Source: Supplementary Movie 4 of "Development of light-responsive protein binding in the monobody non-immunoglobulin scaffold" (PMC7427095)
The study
The authors insert AsLOV2, a plant photosensor domain that changes shape in blue light, into HA4, a monobody (small synthetic binding protein) that binds the SH2 domain of human Abl kinase. They test the chimera, called OptoMB, in vitro and in mammalian cells.

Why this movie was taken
It is part of the test of OptoMB in live cells. HEK293T cells express OptoMB fused to the fluorescent protein irFP (shown, greyscale; brighter means more OptoMB-irFP) and its target, SH2-mCherry-CAAX, which is anchored at the plasma membrane (not shown). There is a single panel, imaged on a spinning-disk confocal microscope. Blue LED light (450 nm) is switched on and off during the movie; a blue box in the lower left corner is stated to mark when it is on. Images were taken every 30 s for 60 min; the printed clock is mm:ss. Scale bar 10 µm.

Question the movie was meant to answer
Does the distribution of OptoMB-irFP within the cells depend on blue light, and if so, how does it behave over repeated light and dark periods?

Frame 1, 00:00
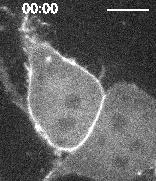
In this dark starting state (no blue box is displayed), the central HEK293T cell holds much of its OptoMB-irFP at the plasma membrane. A sharp rim of irFP outlines the cell body and continues into its thin, ruffled extension, consistent with the monobody binding SH2-mCherry-CAAX, whose lipidated CAAX tail anchors it in the membrane's inner leaflet. The rim coexists with a diffuse interior pool, so part of the OptoMB is unbound, perhaps because it outnumbers the available SH2 sites. The two dim interior patches are probably nucleoli, which would mean that free OptoMB also enters the nucleus.

The large neighbour is a useful contrast: its OptoMB is almost entirely diffuse, with no comparable rim. It probably makes little SH2 anchor, but the mCherry channel is needed to confirm that.

In AsLOV2, blue light is known to form a bond between the flavin and a cysteine, undocking and unfolding the C-terminal Jα helix; in darkness the bond breaks and the helix refolds, usually within about a minute or so. The experiment asks whether this change, transmitted into HA4, alters its grip on SH2. Weaker binding should release OptoMB from the rim into the cytosol, and reversible switching should let it return in the dark.

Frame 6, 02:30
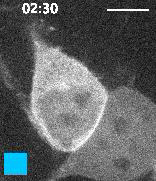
OptoMB lets go of its membrane anchor within about 30 s of blue light. Through the dark period the irFP rim stayed sharp, and it was still intact at 02:00, when the box first appeared, probably because the light had only just come on. By 02:30 the thin rim is largely gone and the cytoplasm is about half as bright again, so the pool has moved inward. This fits Jα unfolding weakening HA4's grip on SH2, with diffusion then spreading the freed protein in seconds.

The nucleus now stands out as a dimmer compartment, although in the dark it was at least as bright as the cytoplasm: its own signal has hardly changed while the cytoplasm around it has risen. The freed protein therefore reaches the cytoplasm first. OptoMB-irFP is roughly 60 kDa per chain, and larger if its irFP pairs up as iRFP713 does (PMC4698714), so it probably crosses nuclear pores slowly; 40–60 kDa is often quoted as the size where passive passage becomes inefficient, without a sharp cutoff (PMC9437005). The two dark patches lie inside the nucleus, supporting their identity as nucleoli. The broad bright band along the lower cell edge is probably mostly thin cytoplasm around the nucleus, though some bound OptoMB may remain.

The rimless neighbour barely changes, which argues against light simply brightening irFP.

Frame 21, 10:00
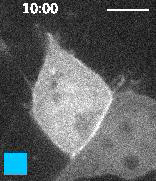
OptoMB stays off most of the membrane for as long as the blue light is on, and the freed protein now spreads into the nucleus. At 02:30 the nucleus was dimmer than the cytoplasm. It draws level at about 05:00, by about 06:00 its boundary has nearly vanished, leaving a nucleolus as the clearest dark patch, and it then becomes slightly brighter than the cytoplasm beneath the membrane, as it was in the dark. This supports a two-step response: release and cytoplasmic mixing within about 30 s, then slower passage through nuclear pores over two or three minutes. A modest nuclear surplus is probably the resting state for unbound OptoMB, perhaps because organelles take up part of the cytoplasm. The bright lower band fades as the nucleus fills, as expected if much of it was cytoplasm.

One stretch of rim persists, sharp at 10:00, along the contact with the neighbour. Lit OptoMB probably binds SH2 weakly rather than not at all, and some may remain where anchor is abundant; a steep or folded membrane at the contact could also brighten it. A compact bright spot appears near the base of the extension at 06:30 and moves inward, perhaps a membrane fold or vesicle that also keeps some OptoMB.

The cell meanwhile becomes more angular and its nucleoli shift, probably through ordinary motility and nuclear movement. The absence of general rim recovery suggests that continuous light keeps most AsLOV2 in the lit state.

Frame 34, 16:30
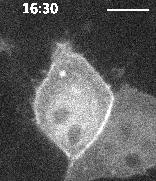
OptoMB rebinds its membrane anchor soon after the blue light goes off, so the release is reversible. The light stays on through 15:00, with the rim weak away from the neighbour contact. At 15:30 and 16:00, with the light off, it has barely recovered, but by 16:30, about a minute and a half after the last lit view, it outlines most of the cell body, although still fainter than in the first dark period. Recovery is slower than release and fits thermal decay of the flavin–cysteine bond, which takes about 55–80 s in isolated AsLOV2 (PMC3867380), followed by refolding of Jα and restored HA4 binding to SH2.

The nucleus is now clearly brighter than the surrounding cytoplasm, with two nucleoli dark inside it: the reverse of 02:30. It already held a modest surplus late in the light. The contrast sharpens at 16:30 because the cytoplasm dims while the nucleus does not: the membrane probably drains the cytoplasmic pool quickly, while nuclear OptoMB escapes slowly through the pores. This supports the earlier idea of slow nuclear exchange.

The rimless neighbour again changes little. The compact spot near the base of the extension persists through the light and into the dark. The extension itself shortens and broadens, beginning while the light is still on, so this is probably ordinary motility.

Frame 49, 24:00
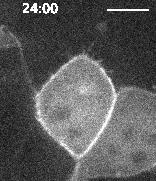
In sustained darkness, OptoMB continues to redistribute from the nucleus to the membrane. At 16:30 the nucleus held the excess; that excess lasts to about 18:00, is largely gone by about 19:30–20:00, and the nucleus has almost blended into the cytoplasm by 24:00, while the rim becomes brighter and more continuous, levelling off by about 21:30. The rimless neighbour keeps a similar brightness, so bleaching alone is a poor explanation. Recovery therefore seems to mirror release: dark-state OptoMB begins to rebind SH2 within a minute or two and draws down the cytoplasm, then nuclear protein leaks out through the pores and is captured at the membrane. The remaining interior signal suggests a balance with an unbound pool, as at the start.

A small bright patch beside the nucleus persists, perhaps OptoMB bound to SH2-CAAX on internal membranes such as Golgi. The compact spot reaches the membrane near the shrinking extension at 17:00; a fainter one lies deeper by 17:30, and neither is visible by 18:30.

The cell also withdraws its extension and smooths its outline, probably through ordinary motility. A thin process linking it to a dim cell nearby was just visible under light and stands out from about 17:00 onward. Returning OptoMB on its membrane probably makes it easier to see, rather than the process having grown at that moment.

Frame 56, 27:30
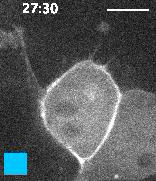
OptoMB has settled into its dark-state balance, with little net movement between membrane and interior over these minutes. The rim stays sharp and continuous through 27:00, the interior keeps a steady diffuse signal, and the nucleus remains blended with the cytoplasm apart from its dark nucleoli. Molecules are probably still binding and unbinding SH2, but at matched rates. The leftover interior pool therefore looks like a true unbound fraction rather than unfinished recovery, perhaps because SH2 sites are limiting.

At 27:30 the blue box returns, yet the rim is still intact, just as at 02:00. This image was probably taken before enough AsLOV2 had switched and enough OptoMB had dissociated, so it serves as the baseline for the second release rather than as evidence of resistance to light.

The cell rounds slightly and shifts while keeping its rim, so this modest shape change does not itself dislodge OptoMB. The bright internal patch also persists.

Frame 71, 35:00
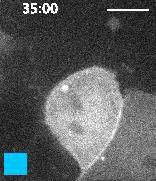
OptoMB lets go of its membrane anchor a second time, so the dark period restored a light-responsive pool as well as the rim. The rim was intact at 27:30; by 28:00 most of its sharpness has gone and the cytoplasm is about half as bright again, so release is again complete or nearly so within about 30 s. That state holds through 35:00 under continuous light. This is what repeated Jα unfolding and weakened HA4–SH2 binding predict, and the rimless neighbour again stays steady.

The nuclear delay repeats too. At 28:00 the nucleus stands out as a dim compartment around its nucleoli, its signal almost unchanged while the cytoplasm has jumped, just as at 02:30. It draws level by about 29:30 and then becomes slightly brighter than the cytoplasm, levelling off by about 34:00. Two releases with the same order make slow passage through nuclear pores the likeliest explanation.

OptoMB also remains along the contact with the neighbour, though the line thins with time. Its return at the same place suggests local anchor abundance or membrane geometry rather than a chance remnant.

The thin process toward the dim cell fades from view, through loss of bound OptoMB, retraction or both. A bright spot appears near the cell edge at 30:00, blurs, then sharpens and lies farther inside by 35:00. It may be a membrane fold or internalised vesicle retaining OptoMB, but this channel cannot identify it.

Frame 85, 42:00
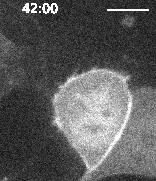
OptoMB starts to rebind its membrane anchor a second time, so the switch now enters its second release-and-return cycle's dark phase. The rim stays weak away from the neighbour contact through 41:00, the last lit view, and at 41:30, with the light off, it has barely changed. By 42:00 it outlines most of the cell body, though still faintly compared with the earlier dark periods and less strongly along the lower free edge. Rebinding is therefore visible within a minute but far from finished. Given 30 s sampling, this onset agrees with the first recovery, which took about a minute and a half to show, and with AsLOV2 dark reversion.

The nucleus and the region around it had stayed somewhat brighter than the outer cytoplasm late in the light. At 42:00 the upper cytoplasm dims while the centre stays bright around dark nucleoli, the first sign that the cytoplasmic pool is drained ahead of the nuclear one again.

The contact line had already thickened slightly by 39:30–41:00, under light, so its earlier thinning was not steady loss. Changing membrane overlap or local anchor is more likely than early rebinding.

Small surface projections stand out at 42:00. Some formed under light, so returning OptoMB probably makes such features easier to see. The internal bright spot moves inward, then disappears after 39:30 and is faintly back by 41:30–42:00, so it probably left the focal plane rather than dispersing.

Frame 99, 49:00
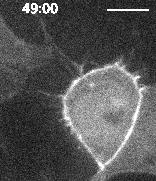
OptoMB keeps leaving the interior for its membrane anchor in sustained darkness, repeating the two-stage recovery of the first cycle. The weak lower free edge seen at 42:00 is filled in by 43:00–44:30, while excess irFP around the nucleoli lingers and then fades, becoming much less obvious by about 45:30. This again fits fast HA4–SH2 rebinding followed by slower nuclear export and capture. By 46:30–49:00 the rim is strong and the interior nearly even around a dark, probable nucleolus; the remaining diffuse signal again suggests an unbound pool.

A compact spot, faint at 42:00, is clear by 43:00 and dims by 49:00, while a broader patch emerges near the nucleolus from 46:30. Both could be internal membranes carrying SH2-CAAX that recapture OptoMB, though movement through focus could also reveal them.

Fine surface processes, including one reaching toward the dim cell, become visible as the membrane regains OptoMB. Some also change shape, so the cell is probably remodelling them too.

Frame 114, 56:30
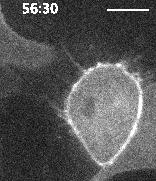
OptoMB stays in its dark-state balance, with a strong rim and a steady diffuse interior through 56:30. Two light exposures have therefore not obviously worn out its ability to hold SH2. The persistent interior signal again looks like an unbound pool at equilibrium.

Inside this stable distribution, the nucleus appears to rotate. A probable nucleolus sweeps from the side nearest the neighbour, through the lower part of the nucleus by about 51:30, to the opposite side by 56:30. It follows a roughly circular path with a radius of about 4 µm and covers about 200°, or roughly 25° per minute. A second, fainter dark body on the other side of the nucleus moves in the same rotational direction between about 51:30 and 54:30. Two bodies circling together favour rotation of the whole nucleus over unrelated nucleoli passing through focus, although a single optical section cannot exclude some tipping. Cytoskeletal forces on the nuclear envelope probably drive it, but the movie does not show them.

The broad bright patch does not travel with the nucleoli, so it is probably outside the nucleus, in keeping with OptoMB on perinuclear membranes such as Golgi. The compact spot comes and goes, probably through focus, and looks ring-like at 55:00. This suggests a vesicle carrying OptoMB on its membrane, perhaps an endosome or macropinosome with SH2-CAAX.

The cell blunts its lower tip and remodels its fine projections without losing the rim.

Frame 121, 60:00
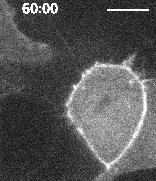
OptoMB ends the hour in its dark-state balance, held on a strong, continuous rim above a steady diffuse pool. After two light exposures the rim stands out from the interior about as clearly as at the start, so in this cell the answer is yes: blue light controls OptoMB's location, with fast release and repeatable return in the dark. Attributing that return to SH2 rebinding still rests on the unseen mCherry channel and a non-binding control.

The probable nucleolus moves on from the free side toward the upper part of the nucleus, tilts and becomes fainter. It stays close to the same circular path, at a similar distance from the centre, so nuclear rotation continues in the same direction, after a pause near 57:00–58:30. Its fading suggests that it is also partly leaving focus. The perinuclear patch fades by 60:00, so my Golgi reading remains tentative.

Compact spots appear just beneath the membrane at 57:00–57:30 and again at 59:30–60:00, probably vesicles or membrane folds carrying SH2-CAAX. The cell meanwhile extends a projection from its upper edge and sharpens its lower tip again, all without losing bound OptoMB.

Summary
OptoMB-irFP shuttles between SH2-mCherry-CAAX at the plasma membrane and a diffuse interior pool, and blue light sets the balance. In darkness (00:00) a sharp rim coexists with unbound protein. The box appears at 02:00; by 02:30 most of the rim is gone and the cytoplasm is about half as bright again, as expected if Jα unfolding weakens HA4's grip on SH2. The nucleus, at first left behind, draws level at about 05:00. Release lasts through 15:00, the last lit view, except along the contact with the neighbour.

With the light off by 15:30, OptoMB outlines most of the membrane by 16:30 and the rim strengthens until about 21:30, while the nucleus holds an excess that fades by about 20:00. The rim is intact when light returns at 27:30, largely lost by 28:00 and weak through 41:00. It is visible again by 42:00, strong by about 44:00 and stays so to 60:00. Fast binding changes, followed by slower nuclear exchange, explain this order. The cell meanwhile rounds, shifts and remodels its projections.

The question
Yes: OptoMB's distribution depends on blue light, reversibly, over two cycles. It holds the membrane in the dark (00:00, 27:30, 49:00, 60:00), leaves most of it within about 30 s of light (02:30, 28:00) and begins to return within a minute or two of darkness (16:30, 42:00), with the rim taking several minutes to regain full contrast. The final rim is about as distinct as the first, so switching shows no obvious fatigue.

The movie answers the localisation question clearly for this cell, but only partly establishes mechanism. The rimless neighbour's nearly steady signal argues against a light effect on irFP itself, but SH2 is unseen and there is no light-insensitive or non-binding control in cells. The study's bead movie supplies a control in vitro: under blue light SH2 leaves an OptoMB-coated bead but stays on the control bead. Sampling every 30 s also limits the kinetics.

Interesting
The nucleus lags behind the cytoplasm in both releases: at 02:30 and again at 28:00 its signal hardly changes while the cytoplasm jumps, and it catches up over about two or three minutes. In the first dark recovery it lags the other way, keeping its OptoMB at 16:30 while the cytoplasm empties. Slow passage of OptoMB-irFP through nuclear pores probably causes this; I am fairly confident because it repeats. A nuclear marker, FRAP and larger or smaller fusions would test it.

OptoMB remains along the neighbour contact during both light periods. Lit OptoMB may retain weak SH2 binding that abundant anchor makes visible, or a steep or folded membrane may concentrate signal there. Its recurrence is clear; its cause is uncertain. Ratioing irFP to SH2-mCherry and a general membrane dye in z-stacks, at several light doses, would separate these.

A probable nucleolus circles the nucleus by about 200° between 49:00 and 56:30 and goes on along the same path by 60:00, while a second dark body opposite it moves in the same direction for part of that time. This is probably nuclear rotation by cytoskeletal forces. Confidence is moderate, since one optical section cannot exclude tipping or movement through focus. Three-dimensional tracking of labelled chromatin and nucleoli, with dynein inhibition and dark controls, would test it.

